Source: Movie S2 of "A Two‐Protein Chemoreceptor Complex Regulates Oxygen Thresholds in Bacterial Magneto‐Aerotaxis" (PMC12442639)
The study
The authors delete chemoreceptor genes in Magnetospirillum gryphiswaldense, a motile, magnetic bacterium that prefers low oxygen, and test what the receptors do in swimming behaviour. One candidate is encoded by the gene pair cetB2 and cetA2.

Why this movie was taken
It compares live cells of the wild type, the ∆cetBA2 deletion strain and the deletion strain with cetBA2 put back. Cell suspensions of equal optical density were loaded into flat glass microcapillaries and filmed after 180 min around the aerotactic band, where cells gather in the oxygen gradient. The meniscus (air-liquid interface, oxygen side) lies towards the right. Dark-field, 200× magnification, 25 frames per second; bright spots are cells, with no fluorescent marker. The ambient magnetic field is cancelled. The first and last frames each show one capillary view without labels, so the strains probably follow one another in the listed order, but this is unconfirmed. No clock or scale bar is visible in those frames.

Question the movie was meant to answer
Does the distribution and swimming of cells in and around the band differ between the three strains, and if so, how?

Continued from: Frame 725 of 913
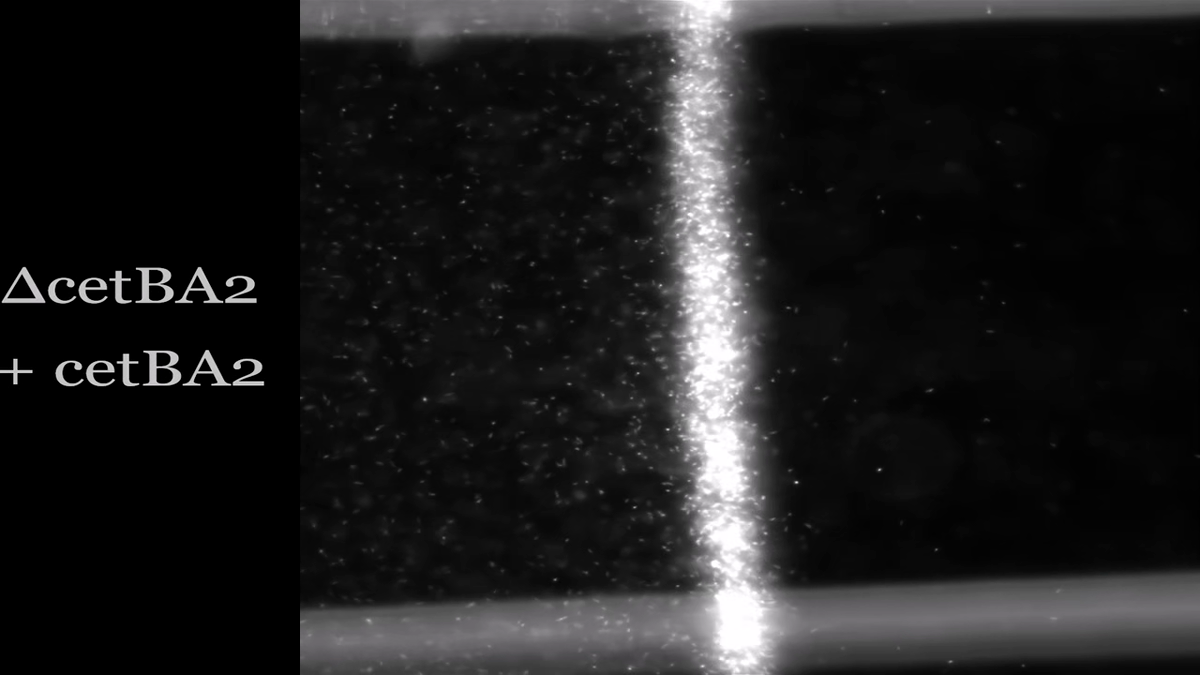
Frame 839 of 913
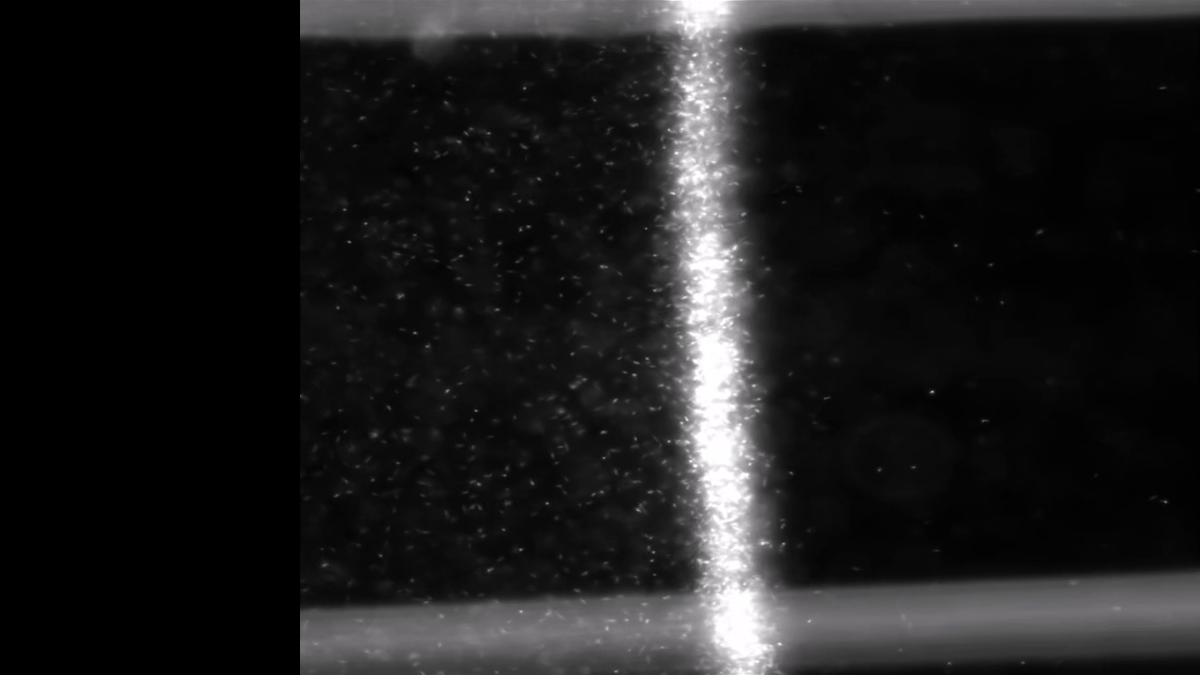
The restored population does not visibly change as a whole: over another 4 s the band keeps its place, width and sharp edges, and the meniscus side stays nearly empty. Within the band, the densest stretch thins at one end and then refills, so local crowding waxes and wanes inside a fixed outline. With nearly 8 s now seen, the rescue looks as stable as the wild-type pattern.

Most cells on the low-oxygen side are swimming right out to the edge of the view, far from the band, without visibly filling or draining that zone. Flagellar motors need an ion gradient across the membrane, so cells swimming there must still be energised despite scarce oxygen. This species can respire nitrate in other work (PMC4065386), which could power such excursions if the medium contains it; brief visits on energy gained in the band are another possibility. In Campylobacter, CetA and CetB mediate energy taxis, so CetBA2 may likewise track the redox state of respiration rather than oxygen itself. The movie cannot distinguish these two inputs.

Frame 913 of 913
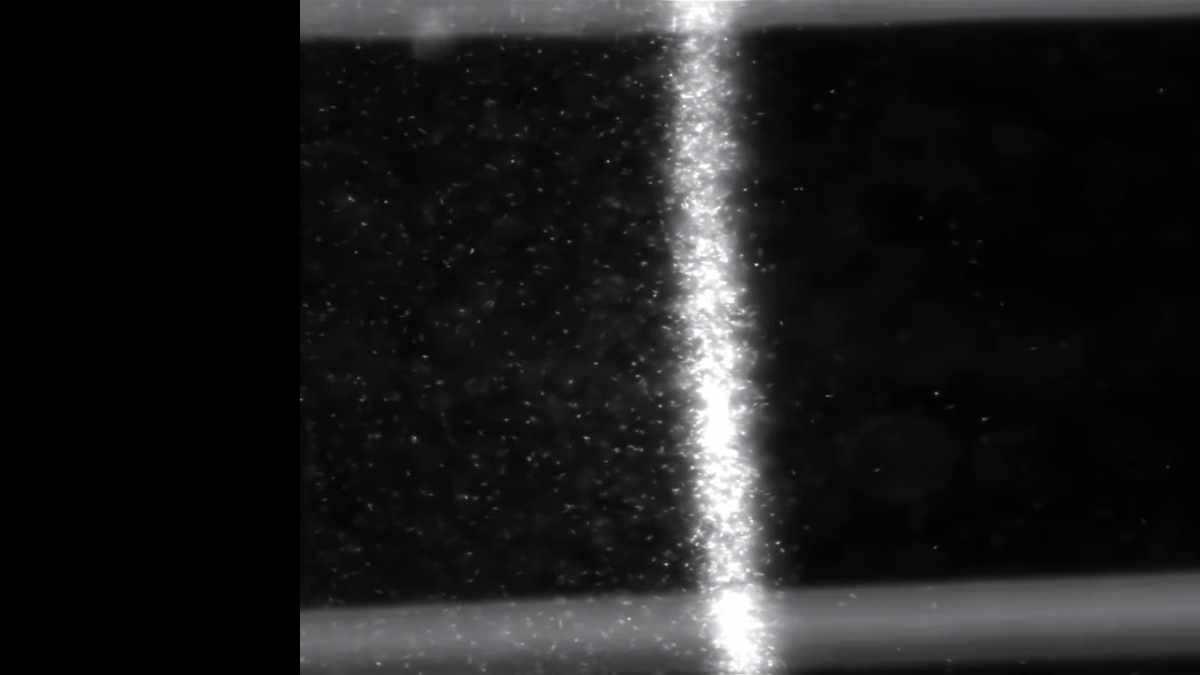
The restored cells keep the band fixed across the oxygen gradient while shifting within it. Over these last 2.5 s its position and width hold and the meniscus side stays nearly empty. The densest stretch, midway across the capillary, thins again at one end, as it did a few seconds ago before refilling, so this is probably a passing fluctuation in crowding and not a lasting loss. Oxygen is probably similar all along the band, so sensing gives cells little reason to stay at one point there, whereas leaving toward either side changes oxygen and can trigger a reversal. Cells shifting in depth could also alter the local density seen.

About 10 s per strain now answers the question for distribution: wild type and restored cells stray mainly to the low-oxygen side, ∆cetBA2 cells toward the meniscus, and all three keep a band, which only in the mutant is broader and creeping toward the meniscus. CetBA2 therefore probably drives avoidance of higher oxygen, or of its redox effect, while other receptors still support band formation. Cells of all strains swim and reverse, and mutant cells on the oxygen side reverse at least as often as the few wild-type cells there, so a general loss of reversals is unlikely. Whether CetBA2 times reversals to rising oxygen needs longer tracks, and replicate capillaries would test how consistent the pattern is.

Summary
*M. gryphiswaldense* gathers where oxygen suits it. Oxygen diffuses in from the meniscus, respiration probably consumes it, and swimming cells probably stay near the band by reversing when oxygen, or its redox effect, departs from the preferred level.

From 0 to about 10 s, wild-type cells keep a dense, stable band. Scattered cells swim on the low-oxygen side, while few occupy the meniscus side. From about 10 to 20 s, ∆cetBA2 cells also keep a band, but it is broader, its oxygen-side edge is gradual, and it creeps toward the meniscus by about an eighth of its width; many cells roam toward the meniscus and the low-oxygen side is sparser. From about 20 to 30 s, the restored strain again has a sharp, fixed band, a nearly empty oxygen side and scattered low-oxygen cells.

CetBA2 probably feeds a repellent signal through CheA as oxygen rises, while other receptors still support band formation. The changes at about 10 and 20 s are cuts between capillaries.

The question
Distribution clearly differs: wild type (frames 1–305) and restored cells (611–913) stray mainly to the low-oxygen side, whereas ∆cetBA2 cells (307–609) stray toward the meniscus, where cells are roughly ten times as many as in the wild type. The mutant band is about a third broader and looks fainter, though exposure may differ. Rescue ties the shift to cetBA2.

Swimming differs less. In all three strains most followed cells in the well-populated zones swim, with similar speeds on the low-oxygen side, and cells reverse. Wild-type cells on the oxygen side swim about 1.4 times faster than those on the low-oxygen side, as reported before (PMC4077765). Mutant cells on the oxygen side reverse at least as often as the few wild-type cells there, and about equally whichever way they head. A general loss of reversals is therefore unlikely; a missing link between rising oxygen and reversal is my inference. Cells are followed for only about a second, the distance to the meniscus is not shown, and there is one capillary per strain, so a higher preferred oxygen level or an altered gradient remains possible.

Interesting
1. Losing CetBA2 reverses the asymmetry rather than spreading cells to both sides: the low-oxygen side also thins, to about half the wild-type number (frame 535 against 305 and 611). CetBA2 may oppose receptors that attract cells to oxygen. The pattern is clear, the mechanism only moderately likely. Test by tracking reversals during controlled oxygen steps up and down, with oxygen profiles measured in each strain.

2. Only the mutant band creeps toward the meniscus (frames 307–609), while debris in the same view stays fixed. The movement is clear, its cause a guess: a gradient still settling, or a light response such as the shift toward oxygen under blue light in other work (PMC13154873). Test with long recordings of each strain at several light levels.

3. Wild-type and restored cells keep swimming far into the presumably anoxic side. They may power their motors by nitrate respiration or by energy gained in the band. Movement is clear, the energy source a guess. Test by removing nitrate, or deleting nitrate reductase, while tracking speed and measuring oxygen.

